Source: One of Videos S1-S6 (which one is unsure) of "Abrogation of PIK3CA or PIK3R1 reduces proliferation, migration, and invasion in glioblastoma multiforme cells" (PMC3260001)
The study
The authors use lentiviral shRNA to lower two subunits of the enzyme PI3K, the catalytic p110α (gene PIK3CA) and the regulatory p85α (gene PIK3R1), in human cancer cell lines, and test growth, migration and invasion.

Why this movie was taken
It belongs to the migration assay. SKMG26 glioblastoma cells were plated on fibronectin and, 48 h later, imaged every 5 min for 24 h at 37°C and 5% CO2. The six videos cover parental cells, empty-vector control, PIK3CA shRNA, two PIK3R1 shRNAs, and both genes together; the treatment here is not known. There is one panel, in grey transmitted light, with no fluorescent marker. Coloured dots and lines are overlays from the ImageJ Manual Tracking plug-in: each marks one hand-tracked cell and its path, and the colours only tell tracks apart. The file has 144 frames; whether these are all 5 min apart is not stated. No clock or scale bar is visible.

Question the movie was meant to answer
How far and how fast do individual cells move on fibronectin in this condition?

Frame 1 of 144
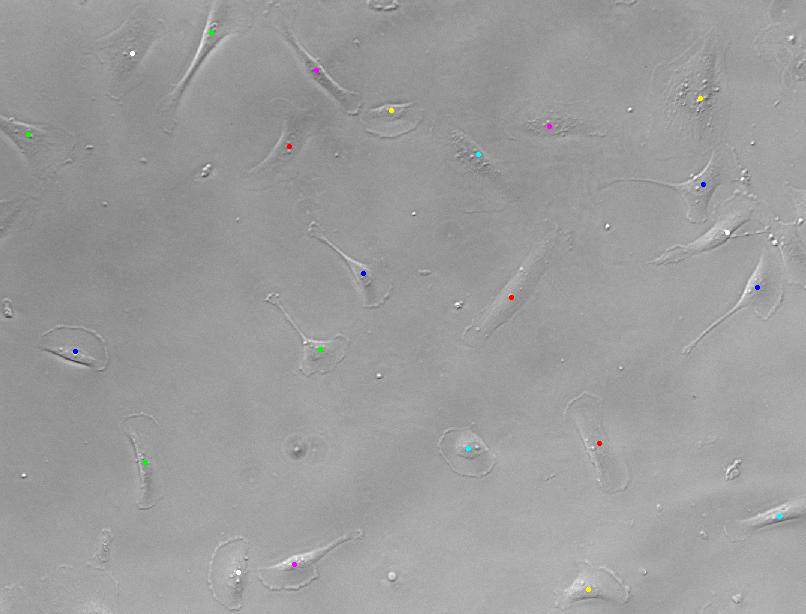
These are SKMG26 glioblastoma cells crawling singly on fibronectin, which their integrins grip. In migrating cells generally, Rac- and Arp2/3-driven actin assembly pushes out a thin lamellipodium, new adhesions anchor it, and myosin II pulls the body forward and detaches the rear. PI3K, a p110 catalytic subunit held by a p85 regulatory subunit, makes PIP3 at the membrane, which promotes Rac activation and helps sustain a front. The experiment asks whether losing p110α, p85α or both changes how far and fast cells travel; which condition this is remains unknown.

After two days on the matrix, the cells are attached, spread and sparse, so most can move without touching a neighbour. Many are already polarized. Several have a broad, ruffle-edged fan on one side of the body and a long, thin tail on the other, with a knobbed tip that is probably still stuck to fibronectin. Others form a crescent, the thick body lying behind a wide, flat sheet, a shape typical of gliding cells. A few are spindle-shaped with no obvious front, or flat and granular, and one is nearly round with lamella all around it. Shape only suggests direction; one frame cannot show movement, and each tracking mark is just a starting point.

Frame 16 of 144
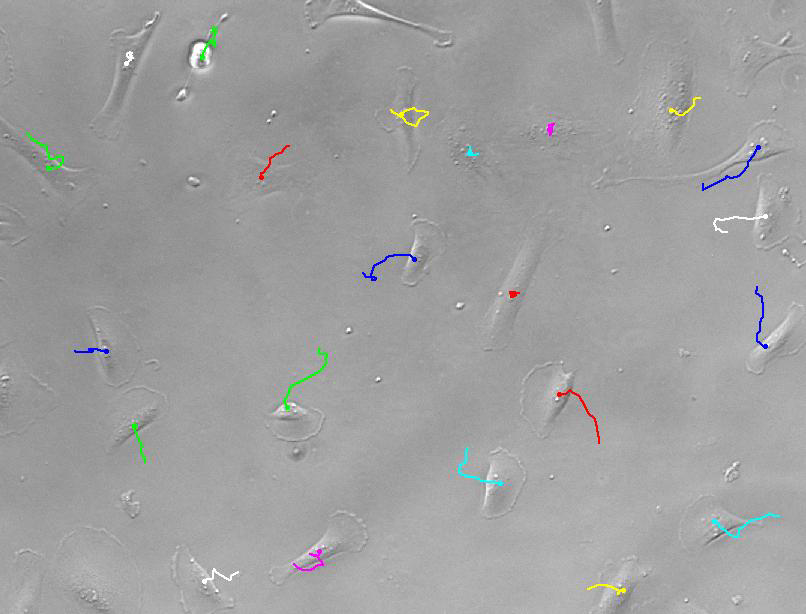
The cells are now clearly migrating, mostly by pushing out a broad lamella and letting the body follow, with frequent turns. At the right, one cell first creeps one way, then reverses: it builds a new lamella at the opposite end, its old front thins into a tail, and it ends as a crescent. Its protrusive machinery has therefore switched ends, probably with Rac activity moving too.

Rear release is uneven. A neighbour advances while its tail tip stays put, stretching the tail and supporting the idea that such knobs are anchored. Another loses its long tail late in the interval, as expected when contraction overcomes adhesion. Two central cells come into apparent contact and then part, perhaps by contact inhibition.

The flat granular cells and a long spindle barely move, so motility varies widely within this one condition. A spindle near the top abruptly rounds up, probably for mitosis, though detachment or death is possible.

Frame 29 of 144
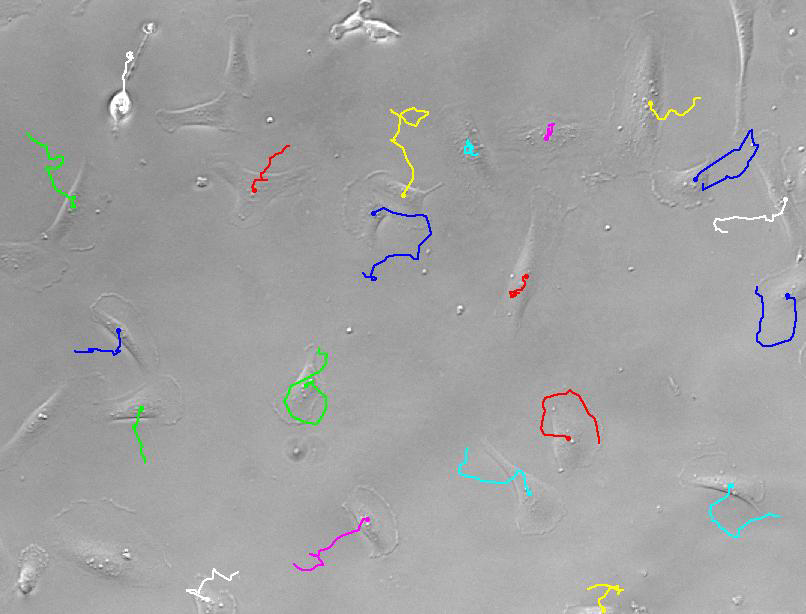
The spindle that rounded up was in mitosis: it splits into two daughters that flatten and crawl apart within a few frames, which rules out death. A second cell at the top then pulls in to a ball, becomes a pair and starts to respread. Late in the interval the tracked spindle at upper left also rounds up, still tethered by a thin strand, so it is probably entering division. Cells in this condition therefore still divide and quickly rebuild their adhesions.

The crawling cells move briskly but keep turning. One swings its lamella from one flank round to the other and makes a U-turn, while another loops back almost to its start, so path length far exceeds net displacement. The long-tailed cell at upper right reverses, opening a broad lamella where its tail had been. Probably the Rac-active zone either drifts along the edge or collapses and re-forms elsewhere. The flat granular cells still hardly move.

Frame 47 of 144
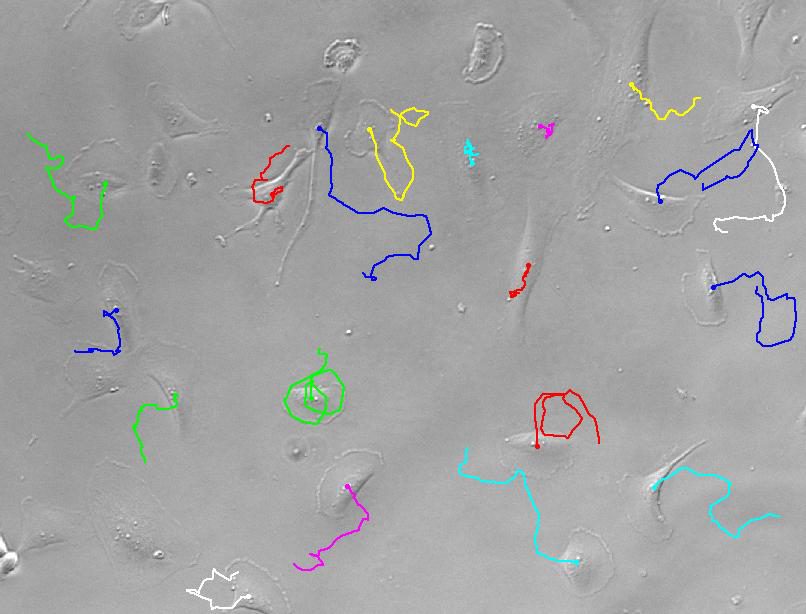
The crawling cells keep choosing between competing fronts. The central crescent cell splits its leading edge: one end leads upward with the body, while the opposite end broadens, creeps the other way, and is then drawn into a very long thread. That tail is therefore probably a losing second front, not just a stuck rear. The branched cell beside it does the opposite, collapsing its broad sheet into thin processes, one with a tip that stays fixed, as if contraction outran adhesion. Withdrawal before mitosis or a response to touching its neighbour could each explain this; nothing yet decides between them.

Two other cells circle almost on the spot, both counter-clockwise, suggesting a front biased to one flank. The one at lower centre makes almost a full turn, ending only about a tenth of its path length away. A few, such as the one below the second looper, travel further between turns. A spindle at left rebuilds a wide lamella and sets off again, while the flat granular cells still barely move.

The tethered ball at upper left became two-lobed and soon gave way to flattened cells, supporting division.

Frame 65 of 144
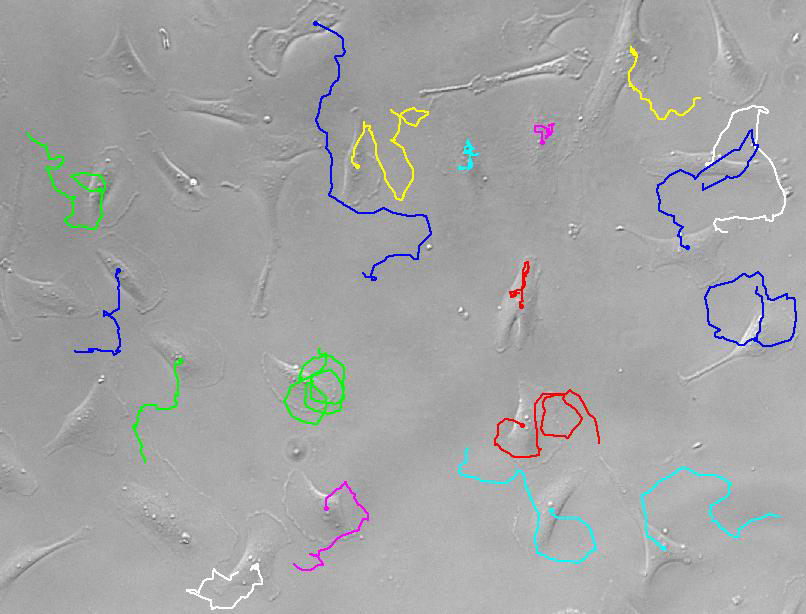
The branched cell rounds up, becomes a bright pair and then spreads as flattened cells, so it has divided. That favours retraction before mitosis over contact as the reason for its collapse into thin processes.

The central tracked cell tears itself apart as it heads upward. Its long thread, still continuous with the body at frame 50, has snapped near its middle by frame 51. The lower half, presumably without a nucleus, opens a small foot at its free tip and creeps on away from the parent, about as fast as many whole cells, until a daughter of the divided cell reaches it. Cells stripped of their nuclei can also polarize and migrate on flat surfaces (PMC7500557).

Elsewhere, the crawlers steer a persistent lamella. The cell at lower centre makes more counter-clockwise loops on the spot. The looper to its right switches to clockwise, having circled the other way before, while the cell below it curves counter-clockwise. Opposite turns side by side argue against a shared external cue and suggest that each cell carries its own lopsided, reversible front. The cell at far right reverses, its lamella narrowing into a long tail as the body moves back right. The central spindle forks at one end and hardly advances, and the flat granular cells remain nearly stationary.

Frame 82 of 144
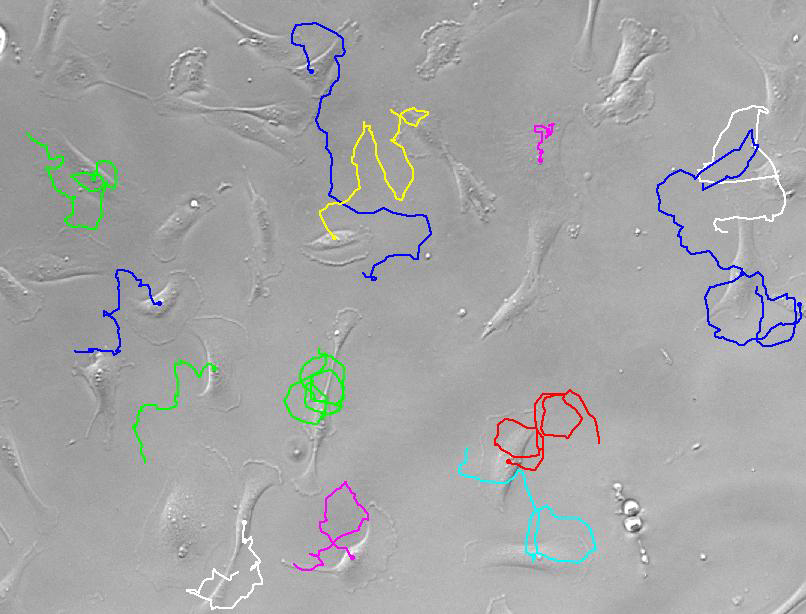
Division now interrupts much of the migration: four tracked cells enter mitosis in this interval, and their tracks end there. The forked spindle balls up first, leaving two beaded strands where its prongs had been, and splits along its old long axis into daughters that soon respread. The strands are probably retraction fibres still held to fibronectin; in other cells, such fibres help orient the spindle and guide respreading. The tracked cells at upper right and lower right follow; the latter is still a bright pair.

One flat granular cell also becomes a bright pair and then two ruffling daughters, so poor motility did not mean it had left the cell cycle. The other flat cell still barely moves.

The circling cell at lower centre stops looping and stretches into a long spindle, probably because two opposed ends now pull against each other. The top cell makes a U-turn, while the neighbouring loopers keep curving, so steering still varies cell by cell.

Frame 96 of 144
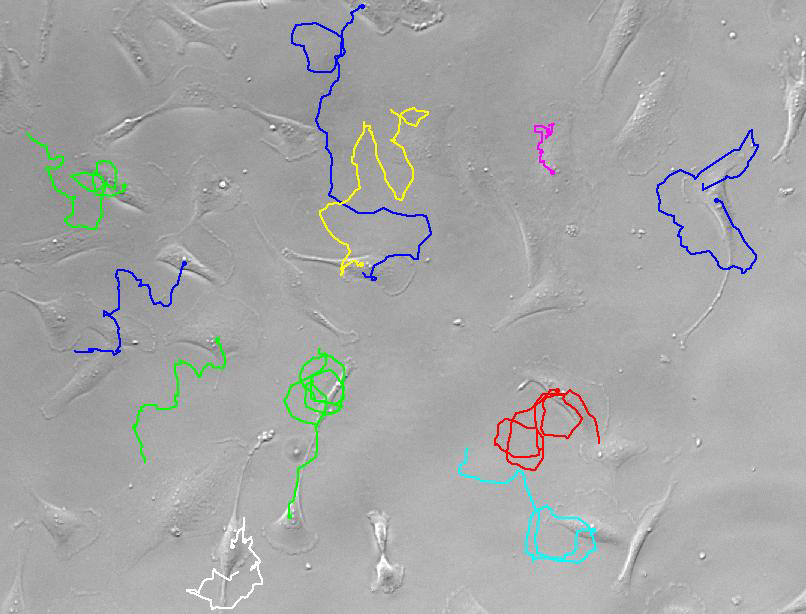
The tug-of-war in the former circling cell at lower centre resolves: its lower end wins, opening a fan that carries the body almost straight down. The upper end thins, draws into a small ruffling piece and then re-elongates, seemingly cut off. It may be a fragment torn free without the nucleus, though a remaining thread or a separate cell cannot be excluded.

The cell at lower left shows the reverse fate. Its broad upper lamella collapses within a few frames into a thread with a knobbed tip while the body edges back down, so such a knob can mark a withdrawn front; whether this one lost to the other end or was retracted ahead of division is not yet clear. At right, the tracked cell reverses and runs upward, leaving a very long tail with its tip still held.

Two more cells divide. The branched cell at left balls up, splits and respreads within about seven frames, and the tracked cell at lower centre has just become a dumbbell of daughters, probably late in cytokinesis. Two other tracked cells end their tracks by crawling out at the right edge rather than by dividing. Neighbouring loopers still circle, and the flat granular cell barely shifts.

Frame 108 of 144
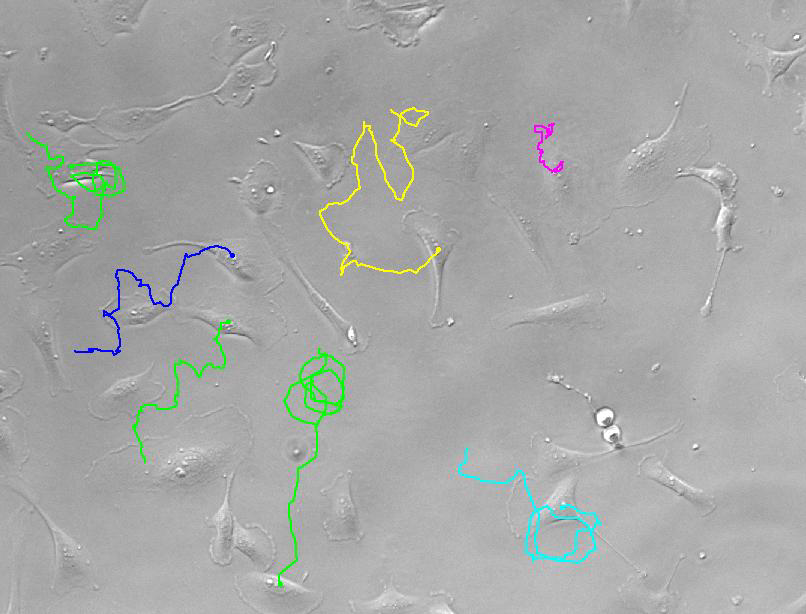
Mitosis keeps interrupting migration: three more tracked cells round up, as does an untracked one at the right edge. The knob-tailed cell at lower left balls up, becomes a pair and respreads within about six frames, so its lamella collapse was probably pre-mitotic retraction. Its strand stays anchored and one daughter elongates along it, supporting a guiding role for retraction fibres. The long-tailed runner at right also divides, with daughters stretched in line with its old tail, while the upper looper at lower right is now a bright pair.

The stranded upper piece of the former circling cell rejoins its body. It lengthens along the old path, then slides down it several times faster than these cells crawl and merges. That speed suggests it was still tethered by a fine thread and was hauled in, probably by actomyosin contraction, although no thread can be followed all the way. Freed of that rear, the cell widens into a crescent and continues downward.

A large, flat granular cell at lower left opens a broad lamella and shifts upward, so flatness does not fix low motility; the tracked flat cell still barely moves. The dumbbell daughters have flattened and parted.

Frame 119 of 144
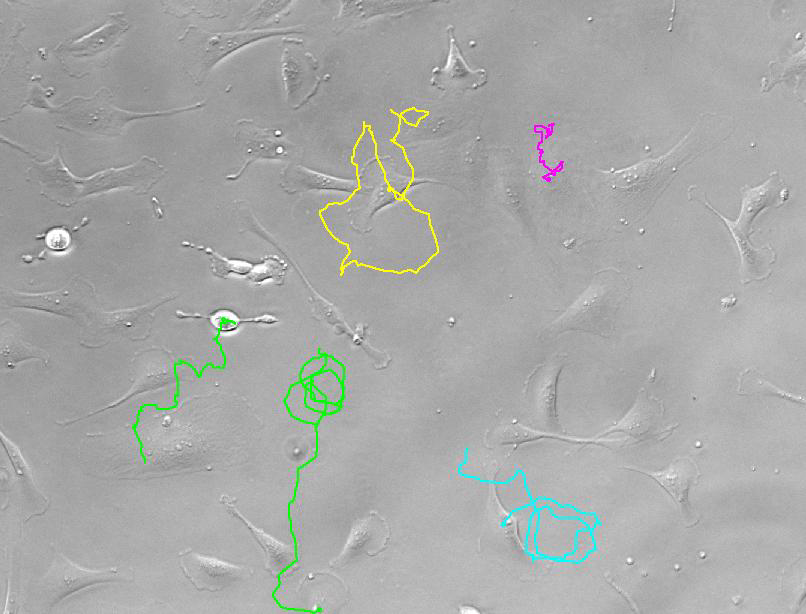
Mitosis takes over more of the population: three more tracked cells and one untracked neighbour at left round up. The persistent looper at upper left balls up first, shows a dark midline that is probably its aligned chromosomes, then splits, and its daughters are flat again about four frames later. The long-tailed cell below it goes from fully spread to two balls within about four frames, and its daughters are already ruffling. Division that quick fits 10-min spacing (144 frames over 24 h) better than 5 min, though this is an inference. The third cell narrows to a spindle, then balls up between two beaded strands lying along its former ends, so anchored retraction fibres again preserve the interphase shape.

The remaining crawlers keep steering. The remaining looper at lower right swings leftward beyond its earlier circle behind a new crescent lamella, yet still bends the same way, so its bias may be weaker for now rather than gone. The central cell curves up and back across its own path, while the tracked flat cell still barely moves.

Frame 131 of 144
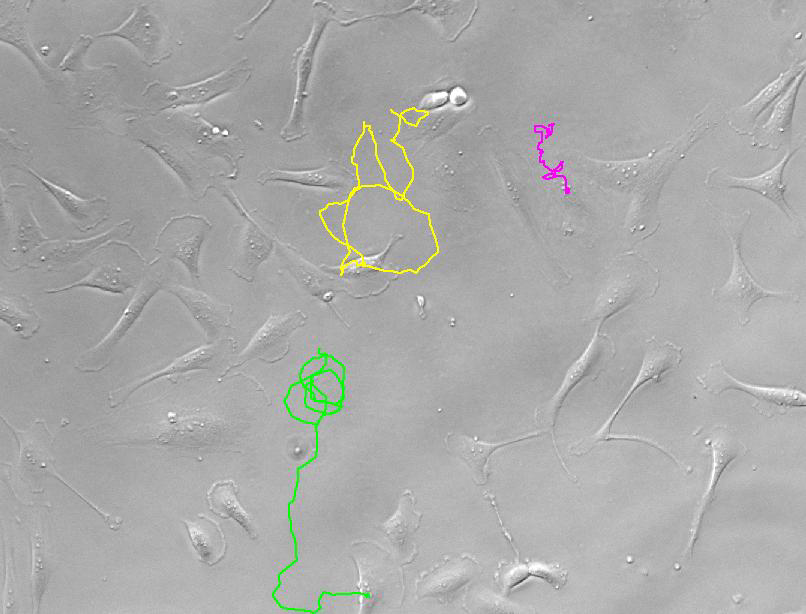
Mitosis claims one more tracked migrator. The looper at lower right curves down and back beneath its old loop, still turning counter-clockwise, then balls up, becomes two balls about two frames later and is already respreading. A beaded strand still ties it to its old tail tip, so some fibronectin adhesions outlast rounding. Only three tracks remain.

The ball between two strands at left splits along their axis, and its daughters lie stretched along the strands before flattening and separating, again consistent with retraction fibres guiding division and respreading. The three-pointed cell at the top first narrows into a spindle, then rounds up and is now a pair.

The central crawler swings left and down onto its earlier route, adding path with little net gain, while the bottom crescent turns right behind its lamella. At right, a long strand linking two cells parts as they pull away. One is a daughter of the looper that divided about 20 frames earlier and the other was already a separate cell then, so the strand was probably overlapping tails and not a bridge left by cytokinesis. The tracked flat cell only creeps.

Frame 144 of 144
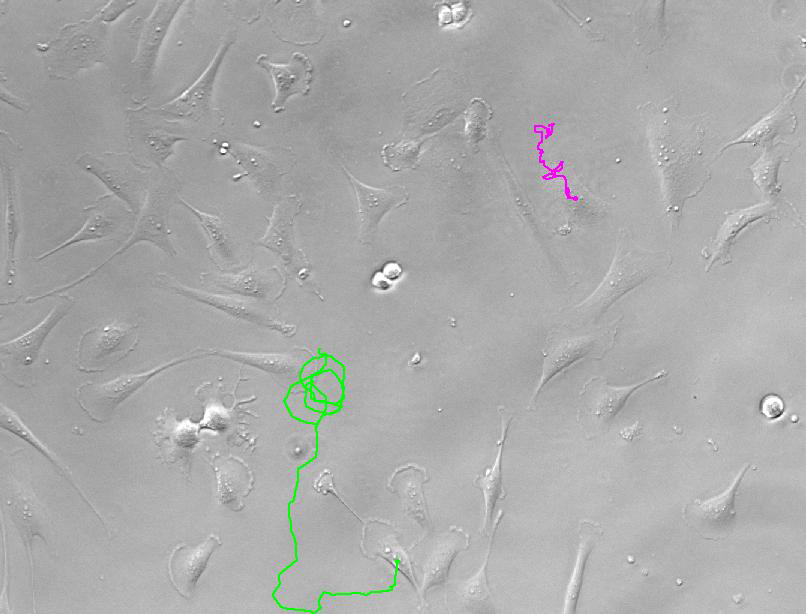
Division now removes the central crawler. Its broad lamella collapses to thin processes within about six frames, the body balls up and is a pair by the end; such a collapse again foreshadows mitosis, when cells generally dismantle many adhesions and stiffen their cortex.

The large flat granular cell at lower left retracts into a big ball inside a halo of fibres, shows a dark midline that is probably its aligned chromosomes, and becomes two ruffling daughters about four frames later. Fibres on all sides, rather than two strands, fit its unpolarized shape. Another cell at the top also divides, one at far right has rounded up, and the earlier top pair has flattened and separated.

Two tracks remain. The bottom crescent turns upward, with a thin process running to a small fan that may be a rival front, while the flat cell only creeps. Cells here clearly migrate and divide, but turning limits net displacement and mitosis shortens tracks. Without the other conditions, no PI3K effect can be inferred.

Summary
SKMG26 cells crawl on fibronectin by extending a broad lamella, pulling the body after it and releasing an adherent tail; in migrating cells generally, Rac-driven actin and myosin II do this. Times assume 10-min spacing, an inference; at 5 min, halve them.

From 0 to 5 h (frames 1-29), polarized cells moved, turned and swapped front for rear, while flat granular cells barely shifted. From 5 to 11 h (29-65), some circled while others split into competing fronts, the losing one often becoming a tail; one such tail snapped and its detached half crept on (50-64). Divisions, seen from the first hours, became more frequent as cells multiplied: by 13.5 h (82) four tracked cells had rounded up in one interval, and more followed to the end. Dividing cells withdrew their lamellae, usually stayed tethered by probable retraction fibres, and daughters respread within a few frames. Of about 23 tracks, 16 ended in division, five left or were lost at the edge of the field, and two lasted to 24 h (144).

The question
Partly answered. Most cells migrate actively but turn so much that they gain little distance: among 19 measurable tracks, the median net displacement was about a quarter of the path. The circling cell at lower centre travelled about four times its net displacement of three to four crescent widths (frames 1, 47, 82, 144). The upper looper at lower right ended close to its start after a path of about ten crescent widths (1, 47, 82, 107). A flat granular cell moved only just over one crescent width net (144).

Absolute speed cannot be given, because there is no scale bar and the frame interval is uncertain. Division shortens most tracks, so total distances are not comparable between cells. The condition is unknown. If all six videos share scale and interval, this one has the fastest cells: median 3.6 pixels per frame, against 1.3 to 3.4 in the other five. That would suit cells with PI3K intact, but this is a guess; none of the videos is labelled, so no PI3K effect can be judged.

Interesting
1. Neighbouring cells circled in opposite directions for hours (frames 47-82). One had reversed its own handedness between loops (29-65), and two circling cells later ran nearly straight (82-107). This suggests an intrinsic, reversible front asymmetry rather than a shared cue. Moderately sure. Test: image Rac and PIP3 sensors in circling cells, and score turning in each shRNA condition.

2. Strands mark a rounded cell's former ends, and several cells divided along them (82, 119, 131). Adhesion memory may orient division: retraction fibres normally guide spindle positioning in other cells (PMC7614879), though a cell-intrinsic route that does not read them has also been proposed (PMC7521479). Fairly sure of the alignment, less of the cause. Test: label β1 integrin and chromosomes, cut strands by laser, and measure spindle angle.

3. Loopers, long-tailed runners and flat granular cells all divided (82-144). Cells apparently alternate quickly between moving and dividing, which argues against fixed migratory and proliferative classes, as in a strict "go or grow" view of glioma. Division is clear, but the broader reading is tentative. Test: track cells carrying a FUCCI cell-cycle reporter, comparing speed by phase and between sisters.

